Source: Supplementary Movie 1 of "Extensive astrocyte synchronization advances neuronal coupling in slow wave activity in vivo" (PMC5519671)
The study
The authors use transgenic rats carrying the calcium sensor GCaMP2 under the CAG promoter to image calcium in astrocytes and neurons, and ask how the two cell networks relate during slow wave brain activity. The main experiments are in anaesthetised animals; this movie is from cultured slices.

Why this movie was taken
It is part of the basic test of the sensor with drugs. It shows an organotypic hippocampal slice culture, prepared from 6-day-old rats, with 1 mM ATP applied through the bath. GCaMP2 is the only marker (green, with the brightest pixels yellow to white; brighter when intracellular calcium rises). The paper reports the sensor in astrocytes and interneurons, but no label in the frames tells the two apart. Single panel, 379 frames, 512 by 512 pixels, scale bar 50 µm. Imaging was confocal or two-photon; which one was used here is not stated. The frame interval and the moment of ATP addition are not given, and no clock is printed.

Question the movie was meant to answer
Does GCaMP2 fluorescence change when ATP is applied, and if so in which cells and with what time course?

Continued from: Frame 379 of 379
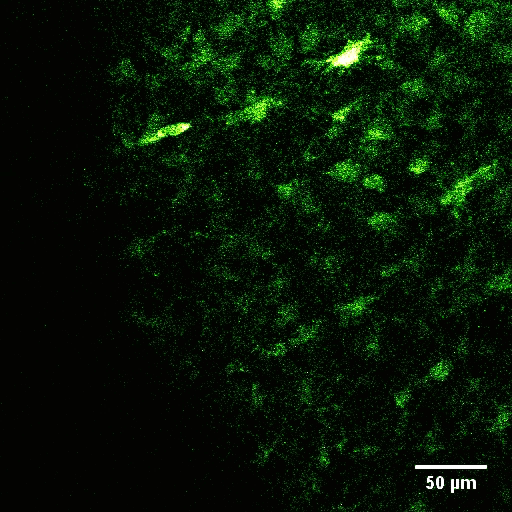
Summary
The slice's cells carry GCaMP2, which brightens when cytosolic calcium rises. For about 30 frames they stay at rest without clear transients. From frames 32 to 50 nearly all then raise their calcium in place, one after another, until the tissue signal is about twice rest; individual cells typically reach two and a half to four times. This plateau holds from about frame 44 to 55, then decays, falling halfway by about frames 64 to 75 and reaching rest near frame 135.

The rise is made of separate cellular events. Most cells spike, fall back and rise again within a few frames, out of step with their neighbours. The field does not shift sideways during the rise, so displacement is not its cause. Several cells go on oscillating: the elongated cell's soma peaks near frames 43, 51, 63, 86 and 111, the large soma near 45, 56, 73 and 100, both at lengthening intervals. Later events are solitary, such as those at frames 221, 244, 353 and 367, while the spindle-shaped cell keeps firing until about frame 350.

In rat nucleus accumbens slices, ATP-evoked astrocyte calcium transients need P2Y1 receptors and internal stores (PMC3199278). That route would explain these repeated spikes, but nothing here separates it from P2X entry.

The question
Yes, GCaMP2 fluorescence changes. About nine tenths of the sampled tissue brightens between frames 32 and 60, after a quiet baseline, which makes ATP the probable cause; the moment of addition is not given and there is no vehicle control. In a companion recording of another slice given glutamate, the mean signal never rises by more than about a tenth, so a doubling is not a general result of adding a drug. The course is a staggered onset, a plateau and a slow decay, followed by single-cell transients. Without the frame interval no durations follow. The slender cell and one small rounded soma hardly respond; the slender cell is bright enough to hide a rise. Shapes suggest glia in places, but astrocytes and interneurons cannot be told apart. After frame 60 the outer margin sinks below its starting level and the field drifts by about half a micrometre, so bleaching or slow depth drift probably contributes. Frame 167 is a copy of frame 1.

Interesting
First, cells within about 40 µm of the margin begin near frame 36 and those more than 170 µm inward near frame 41, with peaks near frames 42 and 52. The trend is real but loose. ATP may penetrate gradually, or inner cells may respond more slowly. A dye added with the ATP could test this.

Second, in the spindle-shaped cell most late transients start in the thick process and reach the body two to four frames later, as near frames 116 to 120, 182 to 184 and 272 to 274. Release probably spreads along the cell from a sensitive site in the process. I am confident of the order, not of the mechanism. Faster imaging, with SERCA blocked or external calcium removed, could separate release from entry.

Third, the oscillations slow down as the tissue signal falls. Declining IP3, from receptor desensitisation or ATP breakdown, could do this. Renewing the ATP, or using an agonist that is not hydrolysed, would tell these apart, and longer recordings before ATP would show whether the late events are spontaneous.

